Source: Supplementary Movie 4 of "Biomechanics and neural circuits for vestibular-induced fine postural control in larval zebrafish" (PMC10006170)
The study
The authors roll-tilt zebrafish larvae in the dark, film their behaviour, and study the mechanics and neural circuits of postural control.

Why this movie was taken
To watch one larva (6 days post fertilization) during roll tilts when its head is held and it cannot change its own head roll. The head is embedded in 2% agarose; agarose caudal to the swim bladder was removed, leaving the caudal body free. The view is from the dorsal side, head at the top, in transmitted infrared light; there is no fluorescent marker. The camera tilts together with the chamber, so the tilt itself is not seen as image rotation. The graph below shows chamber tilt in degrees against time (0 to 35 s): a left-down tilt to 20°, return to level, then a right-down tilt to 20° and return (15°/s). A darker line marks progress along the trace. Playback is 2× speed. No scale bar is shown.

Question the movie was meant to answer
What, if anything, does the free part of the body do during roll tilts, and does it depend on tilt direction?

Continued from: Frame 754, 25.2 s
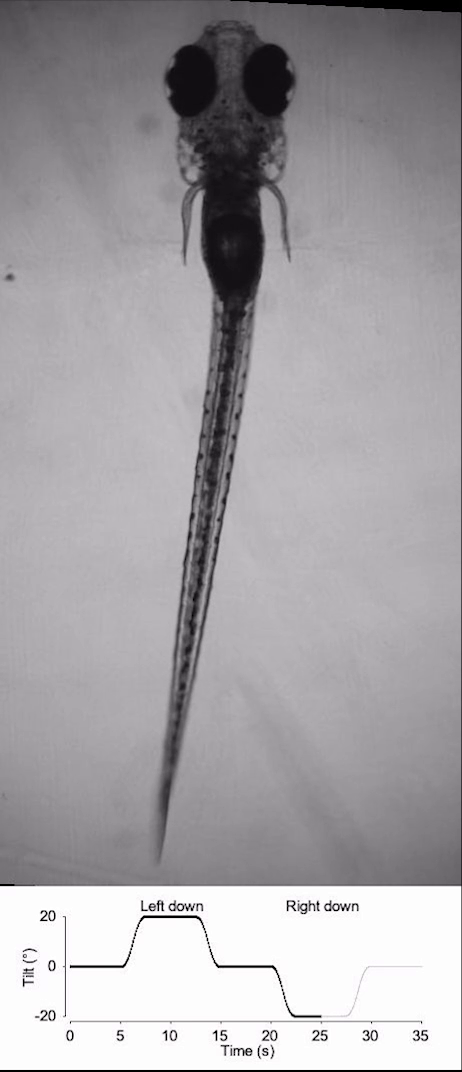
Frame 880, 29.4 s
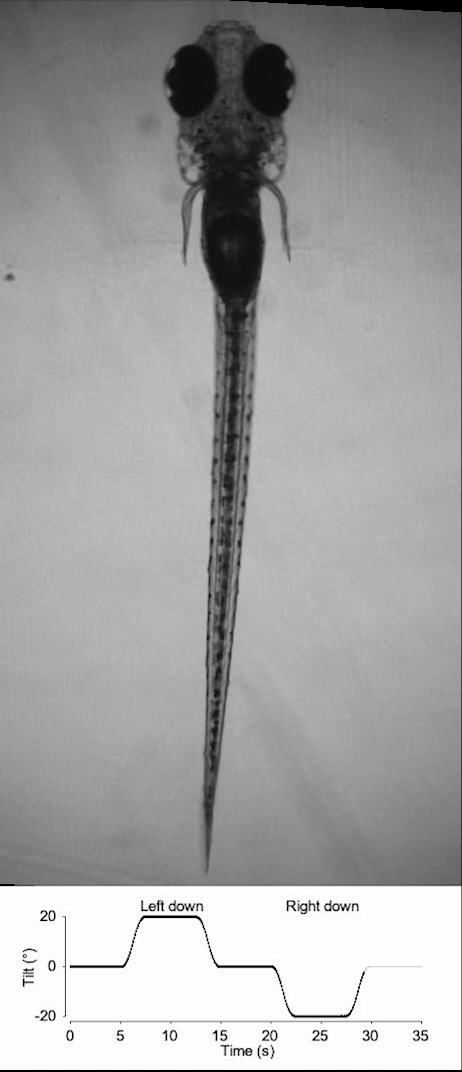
The larva holds a weaker leftward bend for the rest of the right-down tilt, then releases it as the head nears level, so the postural drive again fades with the otolith stimulus. The free body finishes easing, to about 7.5° left, by 25.4 s and stays there until the return begins. The far tail regains focus, but the bend never recovers to 10°, so the drop around 25 s looks like a lasting step down in tone, perhaps set off by the small twitch. Measured from the posture before any tilt, about 6.5° remains, less than the 10° or so sustained on the other side.

When the return begins, the bend deepens from about 7.5° to 8.3° by 28.5 s. This is less than a third of the rise seen on the other side, but it stands well clear of the steady hold and again points toward the raised side, so a brief rise in drive at the start of the return appears on both sides. At 28.7 s the body still holds about 7.5° though tilt has fallen to roughly 11°, then drops to about 4° left by 29.4 s, near 3° of tilt. This lag, repeated on both sides, fits slowly decaying descending drive, slow-muscle relaxation and drag. No swimming strokes are visible.

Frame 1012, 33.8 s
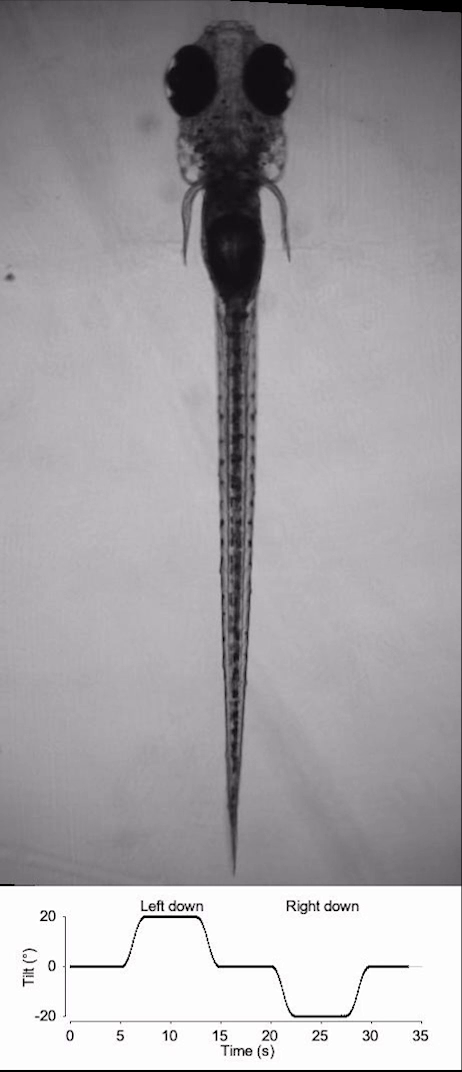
The larva lets go of its leftward bend once the head is level, so on this side too the bend needs a tilted head to maintain it. The free body goes from about 4° left to just over 1° by 30.1 s, then, after a pause, creeps almost to straight by 33.8 s. It does not rebound to the right, and no swimming strokes are visible. The early fall probably reflects fading otolith drive and elastic recoil, and the creep reflects residual tone or tissue settling.

The body does not go back to the 2° rightward posture it held before this tilt. It returns instead to within half a degree of the posture it had before any tilt. This supports reading that rightward posture as an after-effect of the first bend, so left excursions measured from it are overstated by nearly 3°. This side leaves almost no such after-effect, perhaps because its bend was weaker in the last seconds of the hold.

Across both tilts, the larva bent reversibly toward the raised side. This supports an active vestibular postural reflex, which otherwise might help right the body; with the head held, that function remains inferred.

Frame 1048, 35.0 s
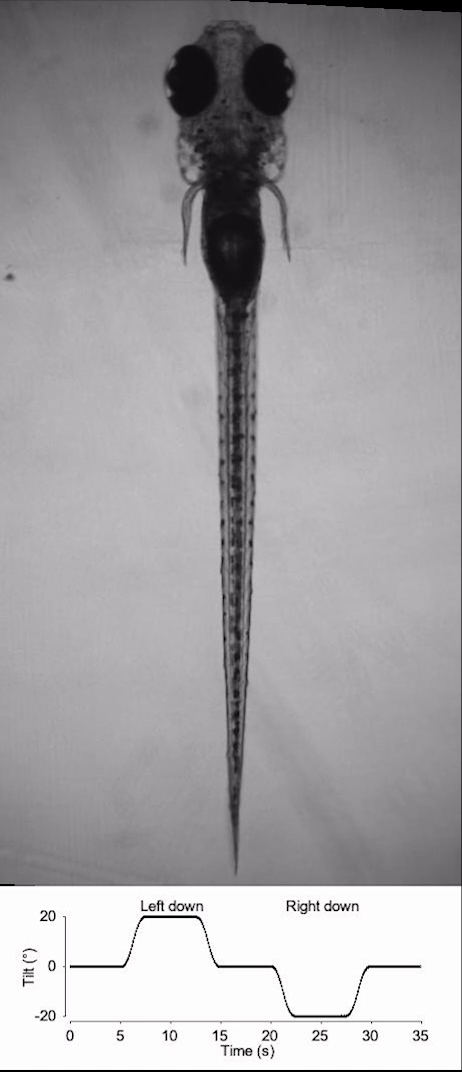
The larva ends the movie quiet and almost straight, with no visible one-sided command to the trunk now that its head has been level for about five seconds. The tail creeps only about a quarter of a degree further toward the fish's right, without a rebound or swimming strokes. Such a small, slow drift fits the last residual left-side tone fading or the tissue settling passively, and the movie cannot tell these apart. A similar rightward creep appeared in the first level period, before any tilt, so part of it may be unrelated to the bend.

The creep has not clearly stopped, but the final posture lies within about half a degree of the one before any tilt. That difference is very small beside bends that peaked well above 10° toward the raised side in both directions. The return to near straight supports a reversible, tilt-dependent reflex, though only one cycle in one fish is shown.

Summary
The larva appears to sense roll as head tilt and convert it into one-sided trunk contraction. In larval zebrafish generally, utricular hair cells signal tilt through vestibular nuclei and descending pathways to spinal motor neurons; none of these cells is visible here. The body stayed nearly straight until left-down tilt began, then bent right, toward the raised side, from about 6 s. The bend peaked at 16–17° near 7.2–7.7 s, relaxed to about 9° by 10.3 s and held. It deepened to about 12° early in the return, then released, leaving about 2° by 19.0 s. During right-down tilt the body crossed to the left by 21.2 s, peaked at 14–15° near 22.5 s, held 10°, and eased between 24.9 and 25.4 s to about 7.5°, just after a quick turn of both eyes. It deepened slightly at the start of the return, released after 28.7 s and was almost straight by 35.0 s. No swimming strokes were seen; the pectoral fins did not move either, but agarose surrounds their bases. With the head held, the bend could not correct sensed tilt; a righting function remains inferred.

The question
The free body bends toward the raised side, and the direction reverses with tilt: right during left-down tilt (6.1–13.9 s, including 6.7 s) and left during right-down tilt (21.2–28.7 s, including 25.1 s). Level frames at 0.0, 19.0 and 35.0 s show it near straight. For this larva, the movie answers both parts clearly. Bends that point uphill and outlast rotation by seconds argue against sagging or fluid lag, so active muscle is likely. The only passive-looking movement was a shift of 0.1–0.2° toward the lowered side as each tilt began. The movie answers the mechanism only partly: it does not show muscle activity, prove that the otoliths drive the response, or test whether it rights the fish. One cycle in one animal also leaves variability unknown.

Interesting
First, flexion concentrates just behind the swim bladder on both sides, and the far tail leaves focus at each peak, suggesting some vertical tipping or twist. Local muscle there might displace body mass relative to the buoyant bladder and generate righting torque. The site is clear, but its meaning is uncertain because the agarose edge crosses the body at the bladder. Moving that edge, adding a side view, imaging muscle calcium along the trunk and ablating local muscle would test this.

Second, both bends peak and then relax under constant tilt, suggesting dynamic plus sustained drive, and both deepen again, more on the right, as the return begins. I am fairly confident of the pattern, but not of its source. Varying tilt speed and hold time while imaging utricular afferents, descending neurons and motor neurons could locate the adaptation.

Third, posture depends on history: bends lag the returning tilt, and after the first tilt the body stayed nearly 3° to the right of its starting posture, whereas after the second it came back to within half a degree. Residual tone, slow relaxation or tissue viscoelasticity could explain this. The lag is reasonably convincing; the after-effect is clear here but was seen on only one side. Repeated tilts in reversed order, with and without muscle paralysis, would separate neural from passive effects.

